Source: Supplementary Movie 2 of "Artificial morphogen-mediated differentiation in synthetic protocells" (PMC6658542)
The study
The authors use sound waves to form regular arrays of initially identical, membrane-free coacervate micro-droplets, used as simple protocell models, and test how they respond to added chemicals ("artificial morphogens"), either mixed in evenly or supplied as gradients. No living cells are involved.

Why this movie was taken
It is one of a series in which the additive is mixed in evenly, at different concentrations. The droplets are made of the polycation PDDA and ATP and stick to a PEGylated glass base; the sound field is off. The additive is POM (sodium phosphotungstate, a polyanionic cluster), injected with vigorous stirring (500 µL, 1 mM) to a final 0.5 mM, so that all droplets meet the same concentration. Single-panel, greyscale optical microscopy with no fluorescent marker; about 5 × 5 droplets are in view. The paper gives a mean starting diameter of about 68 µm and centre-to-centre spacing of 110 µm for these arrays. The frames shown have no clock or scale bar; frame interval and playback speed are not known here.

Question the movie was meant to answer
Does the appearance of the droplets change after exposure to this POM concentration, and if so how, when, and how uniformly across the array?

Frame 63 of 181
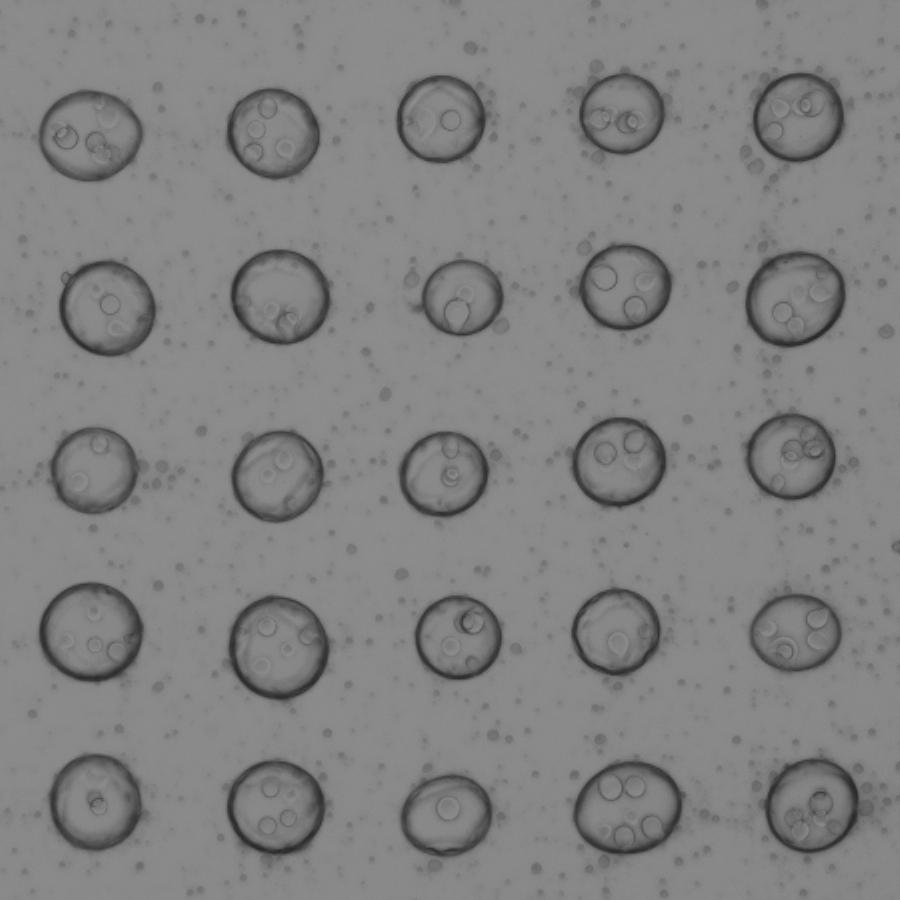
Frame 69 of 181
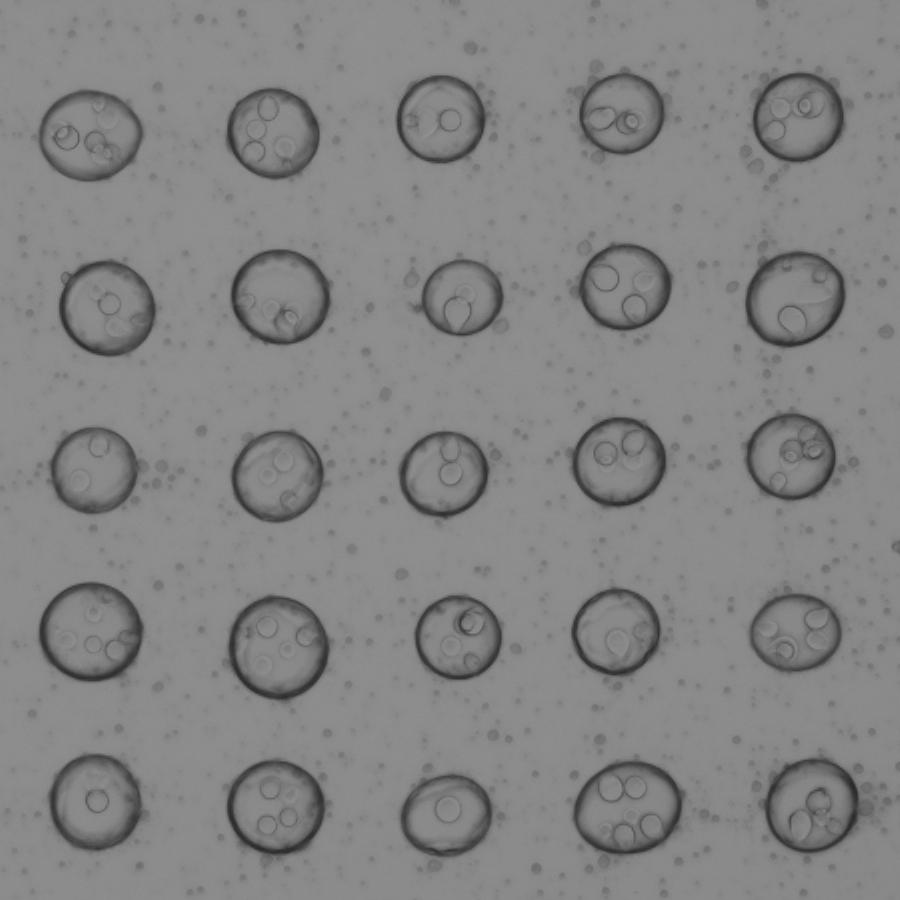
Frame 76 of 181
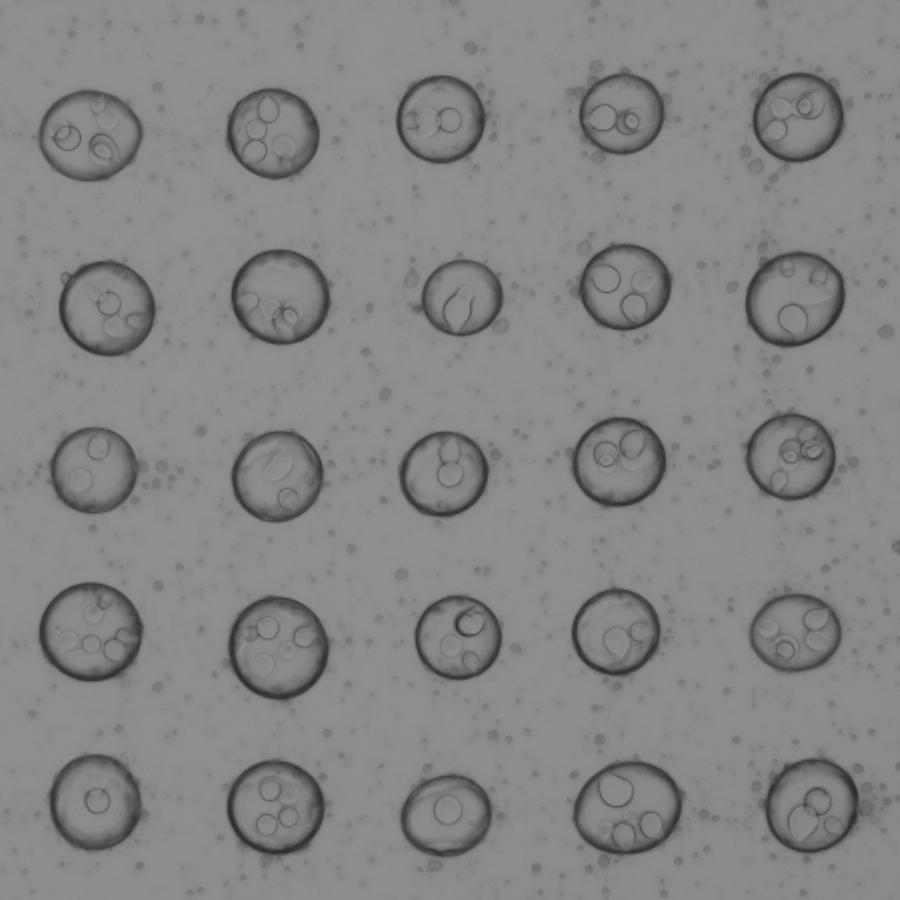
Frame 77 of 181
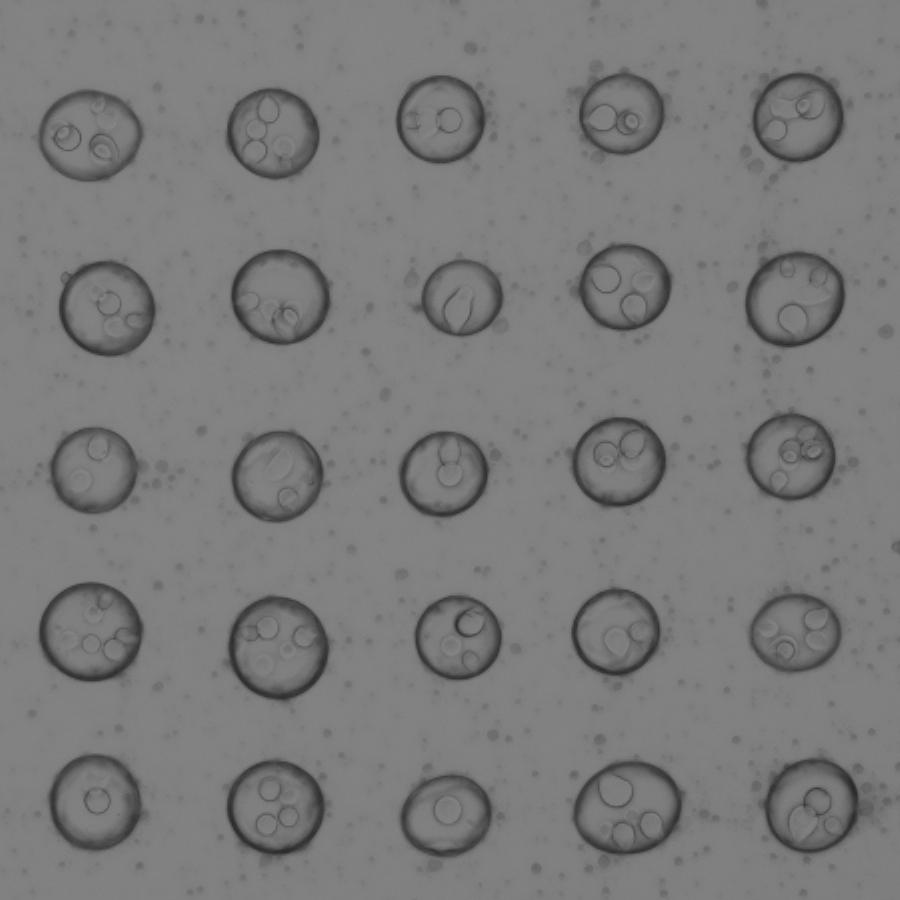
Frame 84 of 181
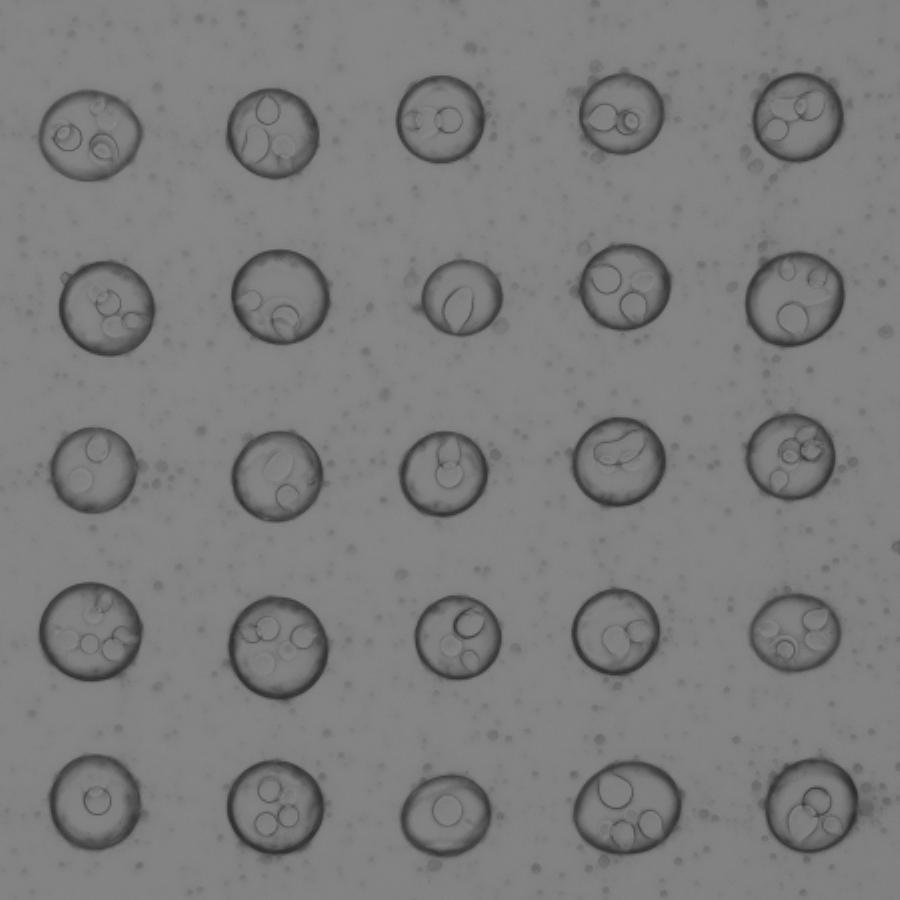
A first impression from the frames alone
Film rupture stays fast while rounding of fused vacuoles becomes slow or arrested. Frames: several small pairs round within a few frames at 63-69, whereas wavy, hourglass and bean-shaped compartments formed after about 95 stay non-round for tens of frames. The opening step still takes only one or two frames. Inference: the matrix may age towards a viscoelastic or yield-stress material as POM binds PDDA, so coalescence is arrested midway. Larger vacuoles also round more slowly, and rim pinning would act the same way, so ageing is not yet separated from size.

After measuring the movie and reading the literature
Merged water pockets stay misshapen for many minutes
Water pockets inside these droplets merge within seconds, but many merged pockets keep bean or wavy shapes, still present in the paper's own 30-minute picture of the same array; whether the droplet material stiffens or the pockets are simply stuck cannot be settled from this movie.

The tests that would settle the cause could not be run: three-dimensional imaging of contacts, microrheology, and a small, free, late merger as a control.

After POM is added, water pockets appear inside the coacervate droplets, grow, and merge. I inspected 28 candidate mergers between frames 65 and 175. The partition opens within one to three frames (about 5 s each) both early and late, so abrupt opening is confirmed but not resolved.

Non-round products are also real. Two mergers followed for 44-60 frames, at frames 117 and 137, end with aspect ratios of 0.63 and 0.66. More tellingly, Supplementary Fig. 10a, labelled 30 min, appears to show this same array, and four of four droplets I compared still hold misshapen pockets, only slightly smoother than at the movie's end. The paper does not comment on them. But lateness is not required: three of eight mergers at frames 65-74 already keep tips or ovals, one to the final frame.

Is rounding slower later? Two measurements disagree. The principal notch at the joint retreats with a time constant of four to eight frames in 7 of 28 mergers; divided by pocket radius there is no trend (rho -0.07, p = 0.88), nor when slower or shorter edges are added. Yet in the three mergers of matched radius, whole-pocket rounding slows from 1.7 to 3.8 to 14.6 frames between frames 70 and 94. Starting shapes differed, and three events are few.

I narrowly favour constrained relaxation, in which pockets relax but stop where they touch the rim, glass or neighbours. Rim tips in early products and corners in Movie 1 fit. Against it, the D-shaped pocket in R5C2 does not reach the rim in projection and persists to 30 min. Stiffening of the matrix, or a skin on the pockets, would explain that and the matched slowing, but not the trendless notch times, the early arrest, or the rounding seen at 1 mM POM, where sizes are not matched. Pinning, skin and ageing are all inferred; none was seen. The first reader's mechanism therefore remains undecided.

Nearest in print are the source's own uncommented figure, simulations of ageing condensates becoming aspherical (PMC8924231), and elastic films arresting merging oil drops (PMC5474033). What remains new is the contrast between quick opening and lasting misshapen pockets within coacervate vesicles, a modest addition awaiting a mechanical test.

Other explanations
1. Elastic skin on the pocket surface (about 20%). For: persistent notches and plateaus with local smoothing still possible. Against: Supplementary Fig. 6 describes a dense membrane only on the outside. Untested.
2. Bulk ageing or yield stress (about 20%). For: whole-pocket time constant 1.7 to 14.6 frames at matched size, 3 of 3; shapes largely kept to 30 min. Against: no trend in size-scaled notch time; fast notch retreat still at 137 and 175; early arrested products; rounding at 1 mM POM, although those lumens are larger and not matched.
3. Size alone (about 10%): late products are larger; cannot explain the three matched events or R4C3.
4. Artefact of splice, drift or overlapping outlines (about 5%): drift small, frame 77 continuous; overlap does blur some outlines.

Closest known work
Nearest: PMC6658542 (source, opened in part): the arrested shapes are pictured in Supplementary Fig. 10a; what is left as new is the timing of opening versus rounding.
PMC8924231 (opened, passages): simulated condensates become aspherical when ageing outpaces fusion; same idea, but droplets, not internal water pockets.
PMC5474033 (opened, passages): elastic interfacial film arrests coalescence of oil drops, with necks partly relaxing; different material.
PMC4756681 (opened, passages): vacuole nucleation, growth and fusion in field-driven coacervates; no arrested shapes in passages read.
PMC6941959 (opened, passages): related POM coacervate vesicles; no rounding data in passages read.
PMC8514506 (abstract only): condensate fusion time and shear relaxation.

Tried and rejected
My first verdict, that ageing was not supported, was withdrawn after a check (matched whole-pocket rounding slows, 3 of 3) and Supplementary Fig. 10a. Polar-ray contours jumped to the droplet rim and were dropped. Watershed failed for R2C5, R4C2, R4C5, most R5C5 and some R1C2 frames, and all Movie 1 lumens; those values are not used. Fits for f117 (failed) and f137 (5.6 +- 8.2) are not used. First traces were superseded by a check. Rim contact was viewed on one sheet of 28 events, but not blinded or counted. Mergers at 174-175 have too short a follow-up within the movie.

